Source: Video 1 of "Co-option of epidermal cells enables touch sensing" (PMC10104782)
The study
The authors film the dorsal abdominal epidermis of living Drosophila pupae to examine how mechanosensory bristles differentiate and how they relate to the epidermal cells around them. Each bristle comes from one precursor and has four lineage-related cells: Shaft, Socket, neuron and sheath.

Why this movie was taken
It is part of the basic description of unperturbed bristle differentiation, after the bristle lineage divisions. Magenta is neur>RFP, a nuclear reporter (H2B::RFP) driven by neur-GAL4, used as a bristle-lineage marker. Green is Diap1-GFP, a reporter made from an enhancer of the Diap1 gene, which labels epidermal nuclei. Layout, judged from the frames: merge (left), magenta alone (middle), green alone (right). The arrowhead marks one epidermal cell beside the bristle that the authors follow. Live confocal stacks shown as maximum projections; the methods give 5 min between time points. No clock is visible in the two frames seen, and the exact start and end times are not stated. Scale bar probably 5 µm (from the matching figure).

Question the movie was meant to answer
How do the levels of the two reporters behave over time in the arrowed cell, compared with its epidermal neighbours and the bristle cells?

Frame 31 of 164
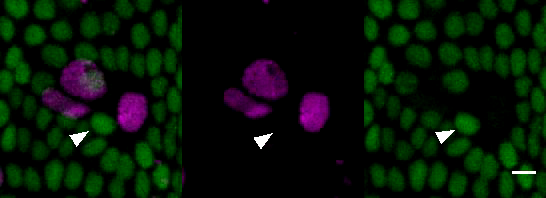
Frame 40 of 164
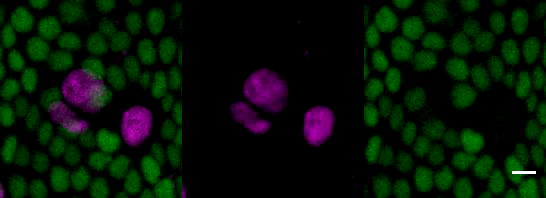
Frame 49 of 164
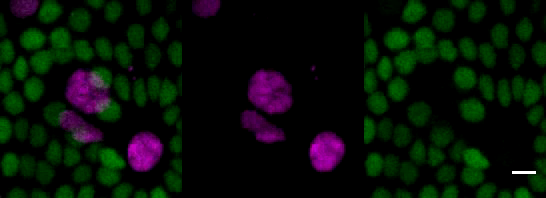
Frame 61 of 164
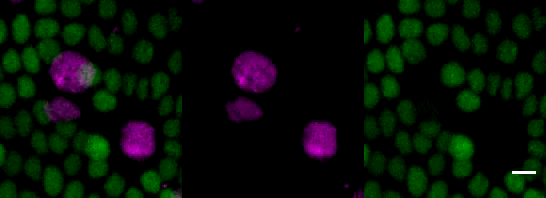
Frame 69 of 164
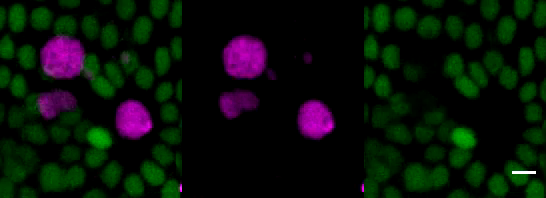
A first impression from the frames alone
An epidermal neighbour raises Diap1-GFP first and becomes neur>RFP-positive hours later. Seen: the arrowed nucleus is already brighter in Diap1-GFP than nearby epidermal nuclei at frame 31. It is more than twice their level by about frame 61, while still RFP-negative. It shows faint, nucleus-centred neur>RFP by frame 81, which strengthens through 97, 116 and 137 and levels off by 141-159. The RFP follows the nucleus across clear gaps and rises while GFP is flat (101-107), so spillover is unlikely. Established: the four bristle cells come from one precursor and GAL4/UAS reporters lag transcription. Inference: a non-lineage epidermal cell is recruited to a partly bristle-like state, and the input raising Diap1 (possibly Yorkie) may come before neur. The bias already present at frame 31 means selection began before this film.

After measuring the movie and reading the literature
Skin cell joins bristle, markers rise in order
In both bristles that could be followed here, one skin cell beside a fly touch bristle brightens in one nuclear marker before a bristle marker becomes visible in it, which the source paper already plots for eight bristles as the making of its "F-Cell".

What cannot be tested here comes first: there is no lineage tracing, no transcription reporter, no unclipped raw data and no Hippo perturbation. The movie therefore shows the order in which two reporters become visible, not its cause.

That order is real in 2 of 2 cells followed. In Video 1 the arrowed epidermal nucleus starts at 1.5 times the epidermal median in Diap1-GFP, passes twice by frame 57 and nears five times at the end. neur>RFP is undetectable to frame 68, faint at 72-80 and then climbs to about frame 134. By whole-nucleus mean it is securely above every other epidermal nucleus in sampled frames only from 83. The RFP sits in the nucleus with a dark ring, and between frames 101 and 107 rises 43% while GFP rises 2%, so bleed-through is unlikely. In Video 2 the cell replacing an ablated one has GFP of 126 against 65 at frame 315 with RFP still in the epidermal range; RFP exceeds it at 327. That panel keeps a visible RFP background, unlike Video 1.

One measurement goes against a simple lead. The GFP ratio to epidermis reaches half-maximum after RFP does (frame 116 against 105), although raw GFP precedes it (89). GFP also clips late. Timing in hours is uncertain, because the 36-55 h title card implies about 10 min per frame and Methods say 5.

The finding is already published. The paper names this the F-Cell, shows this bristle in Fig. 2a and plots both reporters for eight bristles in Fig. 2b, GFP first. Its ablations and genetics, not this movie, support epidermal origin, Shaft dependence and EGFR dependence.

Two parts of the interpretation go too far. Diap1 transcription need not precede neur, since a direct enhancer-GFP is compared with a GAL4/UAS reporter and one EGFR input could give both. Yorkie is possible because diap1 is a classic target, but is untested. The frame-31 bias does not show that selection is finished: 2 of 40 nuclei are brighter then, 3-6 are brighter in early Video 2 frames, and ablation at 36-38 h still yields a new F-Cell.

Verdict: real, in the source paper, low interest. PMC6450671 is the nearest other paper opened and reports epidermal ensheathment without a single recruited cell. Nothing established is left as new.

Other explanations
For the lag, three accounts compete within the explanation above:
1. One EGFR input drives both genes, and the lag is reporter delay or detection limit: about 55%. For: both reporters need EGFR; the extra GAL4/UAS step (established); clipped RFP and reversed ratio half-maxima. Against: none decisive.
2. Sequential inputs, Diap1 first and neur later: about 35%. For: onset order in 2 of 2 cells. Against: not separable from 1 here.
3. Yorkie raises Diap1 before neur: about 8%. For: diap1 is a classic Yorkie target (abstracts only). Against: EGFR accounts for the loss-of-function data; no Yorkie test in the passages retrieved.
Other rivals:
4. Bleed-through or overlap: under 3%. Dark ring, and RFP +43% while GFP +2%.
5. Hidden lineage cell: under 3%. Not traced here; the lineage ends at four cells by about 26 h and the replacement comes from epidermis.
6. Selection already made at frame 31: about 15%. Against: 2 of 40 nuclei are brighter; in Video 2, 3-6 nuclei are brighter than the eventual cell in the first five sampled frames; ablation at 36-38 h gives a new F-Cell.

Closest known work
PMC10104782 (source, opened): same bristle, reporters and order, plotted for 8 bristles in Fig. 2b. Left as new: nothing established; only the ratio half-maximum caveat and the weak early bias. PMC6450671 (passages opened): neurons induce epidermal cells to ensheath neurites in Drosophila and zebrafish; same in that epidermis wraps a sensory structure, different in having no single recruited cell and no Diap1 or neur. PMC4789802 (abstract only): diap1 as a classic Yorkie target in the wing. Bract cells induced by EGFR beside leg and wing bristles are cited by the source (refs 26-28); I found no paper on them to open.

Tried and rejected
Bleed-through, spillover and repeated stills checked, none produces the result. Half-maximum timing rejected as a lead-lag measure: GFP clips, and the ratio version reverses the order. Early brightness as a predictor of the chosen cell rejected: other nuclei are as bright or brighter in both movies. First Video 2 script ran out of memory, rerun as a check. In Video 2 the RFP background is visible, so clipping does not create the order: the cell's RFP is within the epidermal range through sampled frame 315 and above it from 327 (20.5 against a maximum of 10.7), while GFP is already 126 against 65 at 315.

